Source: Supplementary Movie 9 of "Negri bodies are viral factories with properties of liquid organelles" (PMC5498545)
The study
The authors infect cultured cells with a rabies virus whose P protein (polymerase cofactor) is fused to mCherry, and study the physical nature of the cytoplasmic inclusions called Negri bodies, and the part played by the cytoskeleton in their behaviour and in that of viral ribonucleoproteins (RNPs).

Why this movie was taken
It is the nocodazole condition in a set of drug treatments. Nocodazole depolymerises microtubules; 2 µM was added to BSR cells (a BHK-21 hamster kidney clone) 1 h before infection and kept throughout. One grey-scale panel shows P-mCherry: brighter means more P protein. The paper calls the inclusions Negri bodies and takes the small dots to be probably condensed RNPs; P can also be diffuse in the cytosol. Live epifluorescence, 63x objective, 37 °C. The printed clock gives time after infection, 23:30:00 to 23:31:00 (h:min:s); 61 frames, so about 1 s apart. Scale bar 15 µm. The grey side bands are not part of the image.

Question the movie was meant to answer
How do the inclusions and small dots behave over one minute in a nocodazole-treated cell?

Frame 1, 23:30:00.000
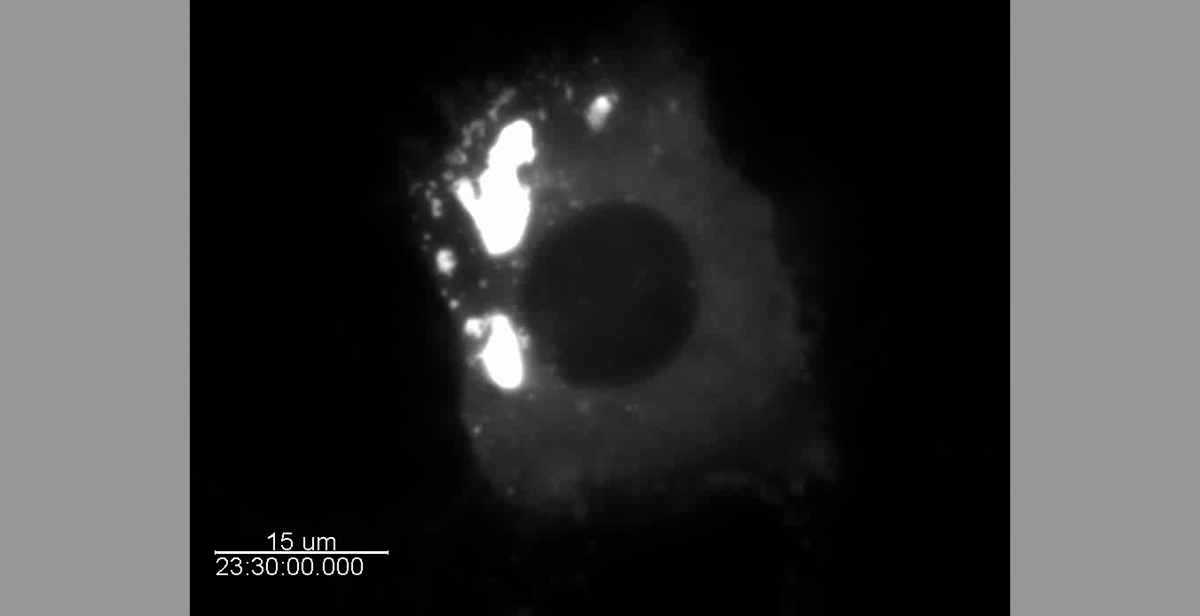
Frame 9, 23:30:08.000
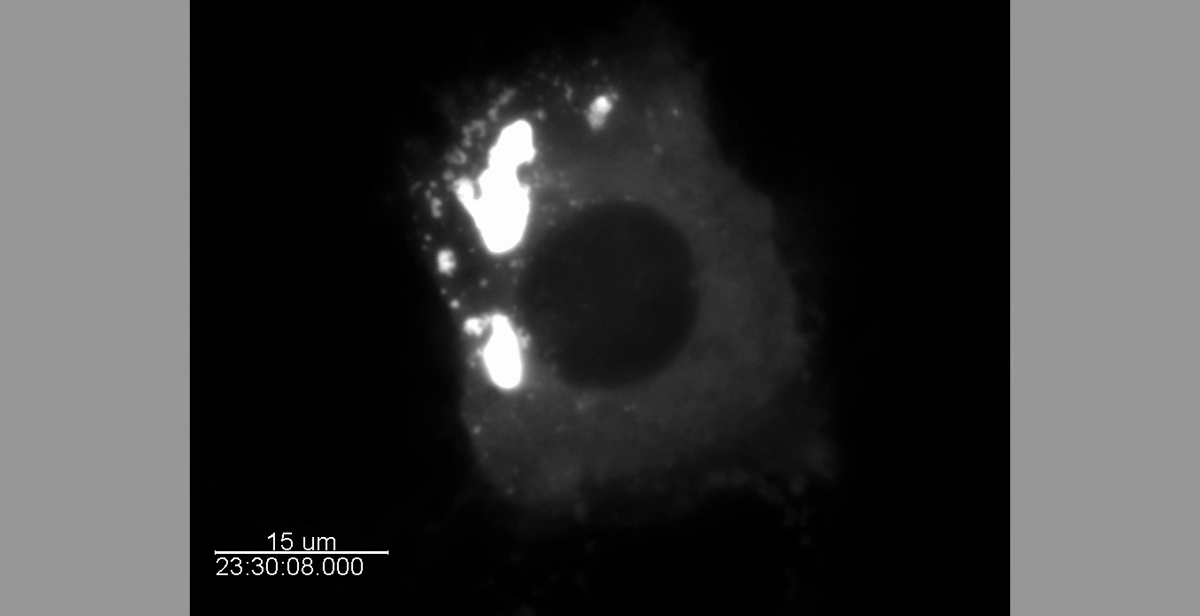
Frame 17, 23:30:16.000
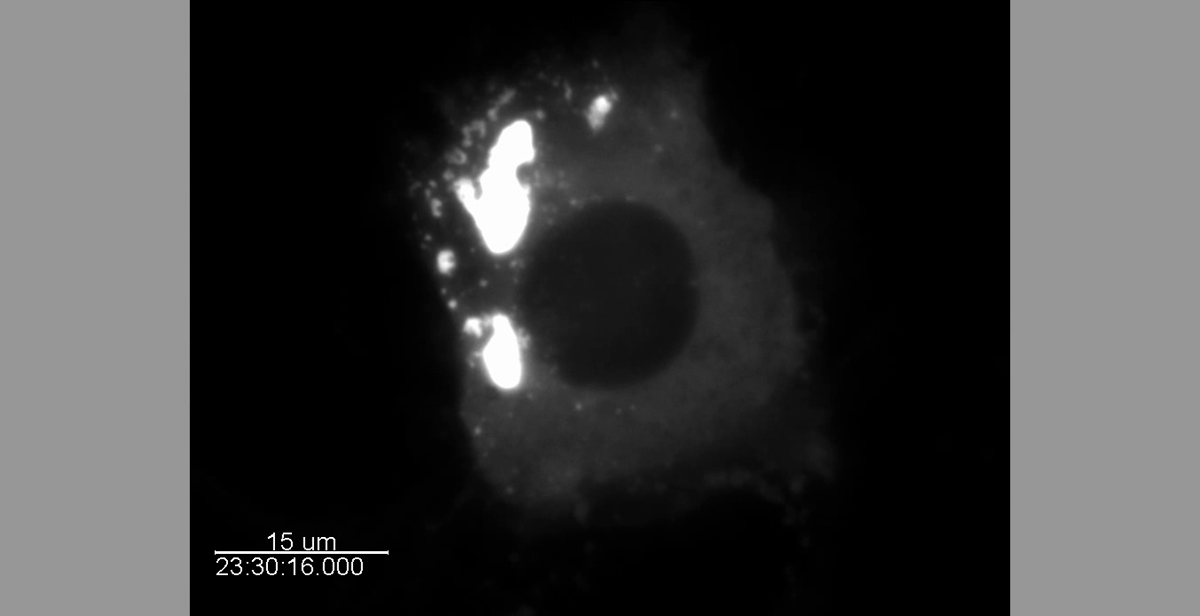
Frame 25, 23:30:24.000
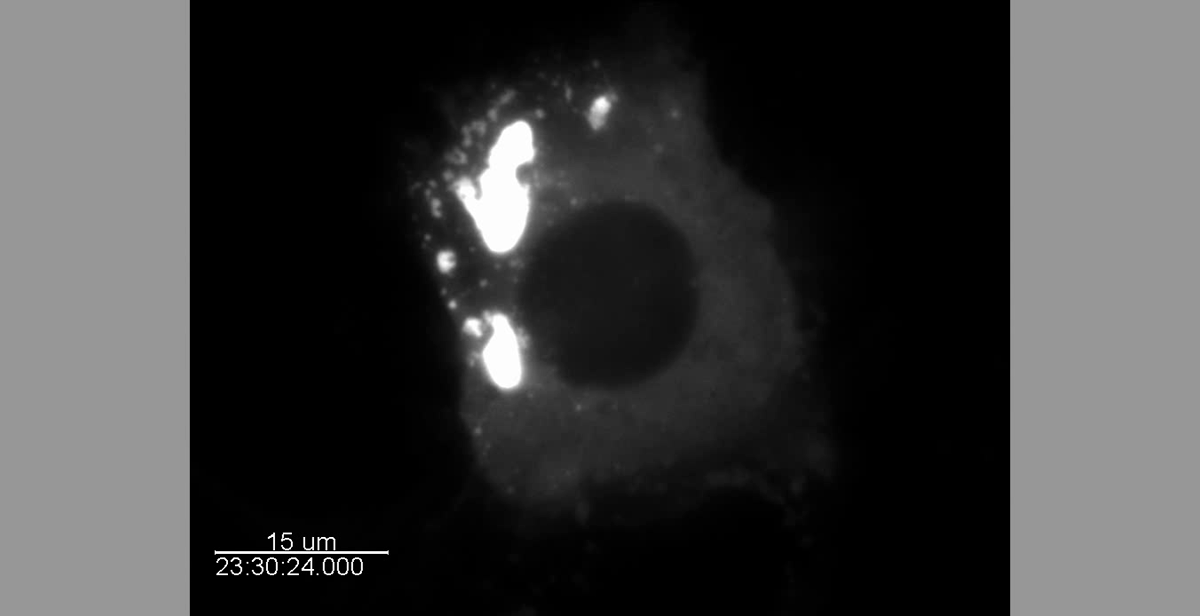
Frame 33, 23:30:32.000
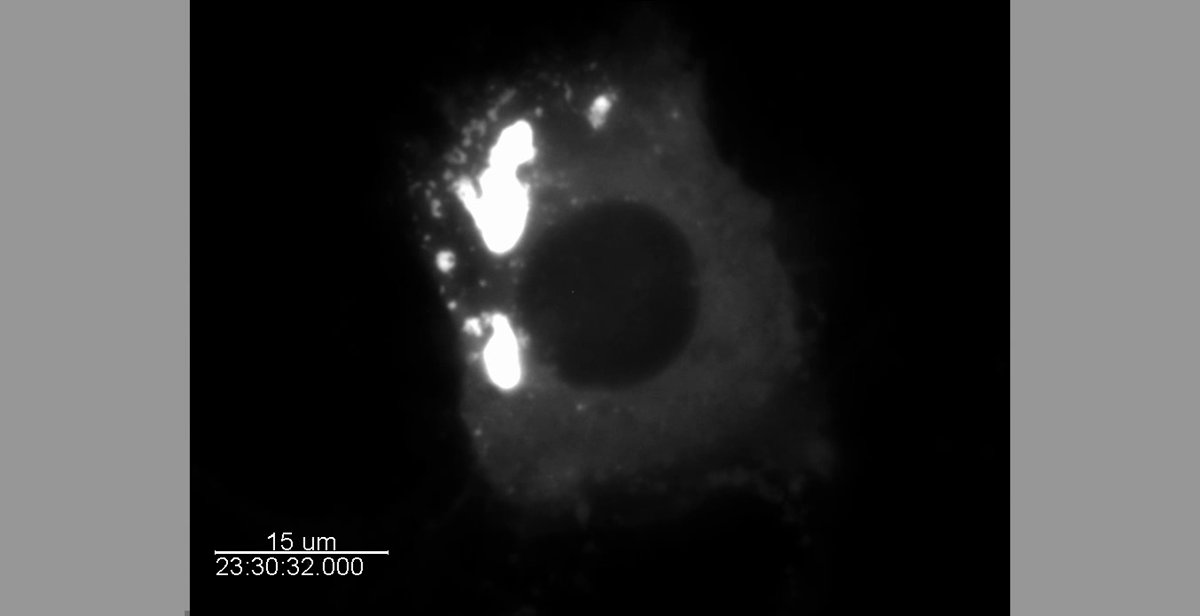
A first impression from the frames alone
P-rich loops, arches and short curved rods, about 1 µm across, instead of simple dots. Frames: several structures are U-shaped or ring-like with dim centres and keep their form for a minute; one arch changes slowly. The background describes only small dots that are probably condensed RNPs. Inference: P or RNPs may coat vesicles, endosomes or fragmented Golgi elements (nocodazole is known to scatter the Golgi), or RNPs may form flexible filaments. Defocus could give some ring shapes, but open U-shapes beside sharp dots argue against that for all of them.

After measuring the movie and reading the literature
Small bent rabies protein bodies, also without drug
In one drug-treated cell three small bodies rich in rabies P protein are bent into a U, an arch and a C for a minute, and at least one similar bent body appears in an untreated cell, so the drug is not required; whether membranes or mere clustering shape them was not tested.

No membrane marker, z-stack or electron micrograph of these bodies exists in the files, so the mechanism is untested. What can be tested is whether the shapes are real and whether they need the drug.

Rabies virus P protein marks large liquid factories, Negri bodies, and small dots taken to be condensed nucleoproteins. In the one nocodazole cell filmed, three bodies beside the upper Negri body are clearly bent: a U, an arch and a C, each 2 to 3 µm long, next to dots about 0.5-0.6 µm wide. The gap is dimmer than the limbs in 61 of 61 frames for the C and arch and in 58 of 61 for the U. They are unsaturated and open-sided, which argues against defocus. The arch changes: one leg shifts 0.17 µm.

The drug is not required. In untreated Movie 8 one isolated body moves for two minutes, opens into a C 1.6 µm long and becomes compact again. Movie 10 shows arcs by eye. I saw none in the frames viewed of Movies 6, 7 and 11. Whether nocodazole makes bent bodies more frequent cannot be judged from one cell each. Golgi scattering is therefore not needed to explain them, though no Golgi marker was imaged.

The best account, about 50% and inferred, is small viral droplets or particle groups shaped by membranes. The paper's electron micrographs show Negri bodies losing roundness beside membranes at 24 h, near this movie's 23.5 h. Later work reports double-membrane envelopment of late Negri bodies, and P droplets surrounded by liposomes. Several measurements count against a vesicle. The Movie 8 body is strongly bent in only 13 of 121 frames, its centre is brighter than the surroundings, and three blur-sized spots describe it fairly well. Touching clusters are therefore a close rival, about 35%. In Movie 9 almost everything is still, so persistence cannot separate the two. P rings around autophagosomes are known for the P5 fragment alone in transfected cells.

The source paper prints this cell in Fig. 5b with the shapes visible but unmarked, and the passages read mention only dots and size classes. Eight searches found no description. The observation is genuine but modest: small bent bodies in two or three cells, and a new case of known shape changes. Imaging P with a membrane dye, or correlative electron microscopy of a Movie 8-type body, would decide.

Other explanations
1. Touching clusters or chains of RNPs/small NBs, no vesicle needed (about 35%). For: nocodazole keeps ejected material beside the NB (Fig. 7); sums of blur-sized spots steadily improve the fit (C 21.9 to 2.8, U 12.1 to 4.7, arch 17.4 to 7.0 for 1 to 6 spots); Movie 10 shows separate dots in an arc; Movie 9 is nearly static, so staying together is no test. Against: the Movie 8 crescent travels as one group, though a stuck cluster would too. 
2. Flexible RNP filaments (about 7%). For: thin curved limbs; ejection streaks. Against: condensed RNP rods in the paper's EM are a few tenths of a µm long. 
3. P on scattered Golgi, endosomes or autophagic membranes (about 5%). For: P5-fragment rings round autophagosomes. Against: bent bodies also occur without nocodazole, and that paper finds rings only with P5 alone. No marker, so untested. 
4. Defocus or display artefact (about 3%). Against: open, asymmetrical, unsaturated shapes beside compact dots.

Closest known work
Nearest opened: PMC9767369 (passages): late NBs enveloped by double membrane and losing roundness; P droplets surrounded by liposomes in vitro. What is left as new: small free bent bodies seen live, in 1 nocodazole and at least 1 untreated cell, cause unknown. 
PMC5498545 (source, passages): late NBs deform with membranes; bubbles in NBs taken as vesicles; differs in being large NBs. 
PMC7499888 (passages): P5 fragment forms rings round autophagosomes in transfected cells; not infection, not full-length P. 
PMC5066959 (passages): same virus live with stress granules; no loops in the passages read. 
Not opened: PMC5405082 (M filaments with microtubule loss), PMC6456594 and PMC10695400 (influenza condensates and membranes).

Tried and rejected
Nocodazole as a necessary cause: rejected, because Movie 8 has a bent body without it. Comparing frequency: not trusted. The mask gave 8 of 41 in Movie 9 (only 3 clearly bent; the rest NB pieces, a straight rod and a notched body) and 21 of 328, or 24-32 of 306-327 under a looser mask, in Movie 8, where crowded dots merge; one cell each, so an effect of the drug on frequency is neither shown nor excluded. Persistence as proof of one object: rejected in Movie 9, where dots are almost still too (one dot moved about 3 px). Spot-sum fits: fixed width, few restarts, so they prove neither chain nor continuous curve. Dim centre as proof of a vesicle: rejected, not darker than surroundings in Movie 8 or 9. In the first version I gave the Movie 8 crescent too much weight; the 13 of 121 bent frames and the three-spot fit count against it.

